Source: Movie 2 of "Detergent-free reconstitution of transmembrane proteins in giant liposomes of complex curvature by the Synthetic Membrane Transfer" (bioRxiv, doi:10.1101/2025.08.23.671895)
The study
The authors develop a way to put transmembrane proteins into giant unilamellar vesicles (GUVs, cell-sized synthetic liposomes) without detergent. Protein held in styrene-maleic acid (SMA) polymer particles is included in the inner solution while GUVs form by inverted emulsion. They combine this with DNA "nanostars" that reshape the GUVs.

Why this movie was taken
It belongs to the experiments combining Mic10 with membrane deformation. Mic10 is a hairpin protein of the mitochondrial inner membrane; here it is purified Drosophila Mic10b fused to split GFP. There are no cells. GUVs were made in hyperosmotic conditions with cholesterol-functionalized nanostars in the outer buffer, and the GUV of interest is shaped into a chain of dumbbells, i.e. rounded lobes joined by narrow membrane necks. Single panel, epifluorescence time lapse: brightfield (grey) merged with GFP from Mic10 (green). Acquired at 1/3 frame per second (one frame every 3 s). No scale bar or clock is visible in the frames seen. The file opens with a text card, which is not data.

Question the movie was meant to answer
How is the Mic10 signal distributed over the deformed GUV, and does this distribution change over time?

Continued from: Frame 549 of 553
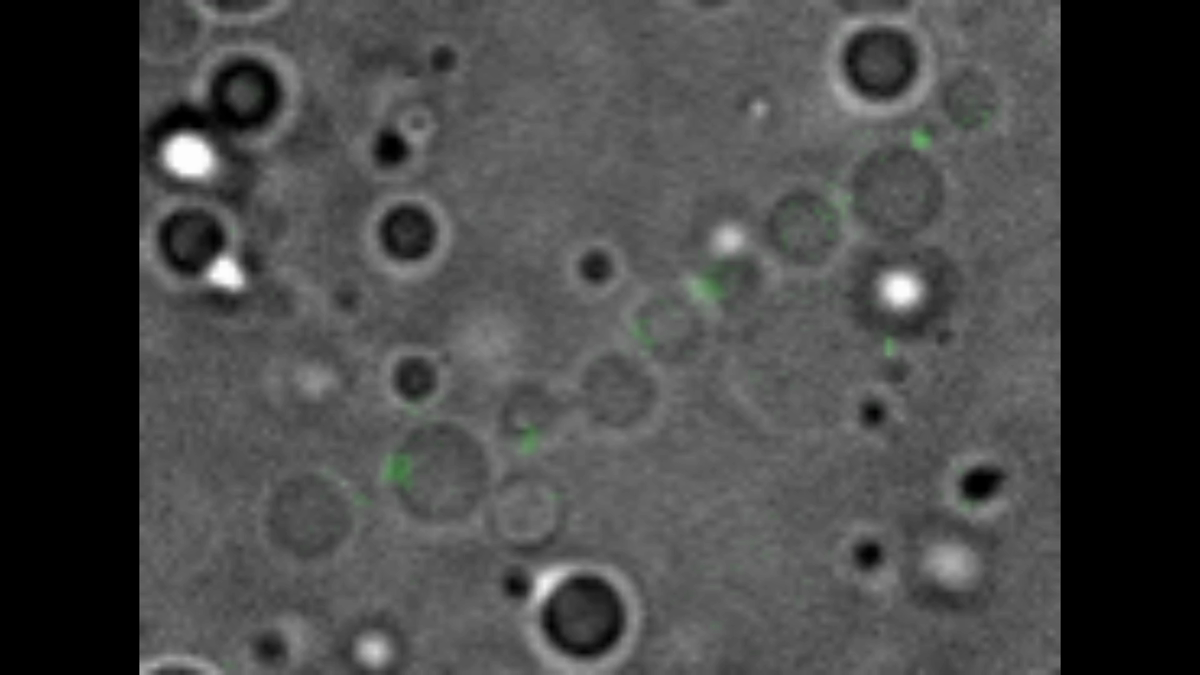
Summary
Mic10 is a small mitochondrial hairpin protein; in yeast, glycine-rich motifs mediate oligomers thought to bend membrane, and Drosophila Mic10b can polymerise into filaments (PMC10803214). Here it sits in a cell-free vesicle with surplus membrane, which DNA nanostars outside probably help shape into lobes joined by necks; nanostars on the outer leaflet gave dumbbells in earlier work (PMC9878720). The title card fills the file until frame 193. Each 3 s acquisition is then held for six file frames, so the recording covers just under 3 minutes. At frame 195 the chain is already formed and most detectable Mic10 is in compact foci, so neither neck formation nor clustering was recorded. By frame 267 (36 s), four mid-chain foci had kept their order while the chain flexed. By frames 339 to 411 (72 to 108 s), foci nearer both ends had also stayed with their junctions, and Mic10 at the lowest neck began to resolve into two spots across a gap. Two mid-chain foci vanished near frame 483 (144 s) but returned 3 s later, so they had probably left focus. At frame 549 (177 s) signal remains at several junctions, though dimmer. No lobe visibly fused or separated.

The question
Mic10 is concentrated in foci, mostly at or beside necks, while the lobe membrane carries weak, speckled signal. That pattern lasts through the recording: the bright foci move with their junctions and none of them is seen crossing a lobe (frames 195, 267, 339, 411 and 549). Only a small, dim spot recurs on the flank of one lobe (frames 428, 440, 482 and 506). On a spherical vesicle in the study's Movie 1, by contrast, Mic10 clusters change place within 3 s, which suggests that the necks hold them. Persistence of the pattern is clear over 3 minutes, but constant amounts of Mic10 are not shown: GFP between the foci falls to about a quarter, probably by bleaching, and defocus changes single foci. Some foci at frame 549 lie slightly beside the junction, perhaps because the chain moved between the brightfield and GFP exposures. A second chain in Movie 3 also keeps foci at several necks. The study reports no neck enrichment of another membrane protein, maltoporin, and infers curvature sensing; this movie alone cannot separate that from self-assembly or trapped aggregates.

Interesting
1. One junction near the lower large lobe shows almost no Mic10 whenever both its lobes are sharp, from early in the recording to the end (frames 212, 218, 278, 290, 302, 344, 350, 536, 542 and 549), and some necks in Movie 3 also look bare. Neck curvature may not be enough to recruit a cluster, Mic10 may be limiting, or that neck may be closed or differ in width. Confidence is high that it is dim, low about why. Confocal stacks with a membrane dye, across several Mic10 doses, would test this.

2. Bright Mic10 bodies also occur away from any visible neck (frames 339 and 483). Mic10 may self-associate or aggregate without neck curvature, as purified Drosophila Mic10b can assemble by itself (PMC10803214). Confidence is moderate to high that such bodies exist, low about their nature. FRAP and glycine-motif mutants would help.

3. Lobes of clearly different sizes coexist with no obvious merging, and the lower terminal lobe sits across a gap from its neighbour in most views, with Mic10 often in two spots along it (frames 350, 362, 428, 435 and 549). That neck is probably a short tube, and necks elsewhere may be nearly closed, limiting exchange; Mic10 or nanostars might stabilise them. The gap changes with tilt, so growth of the tube is not shown. Confidence is moderate for the tube, low for its cause. Bleaching a lumenal dye in one lobe, with and without Mic10, would test exchange.

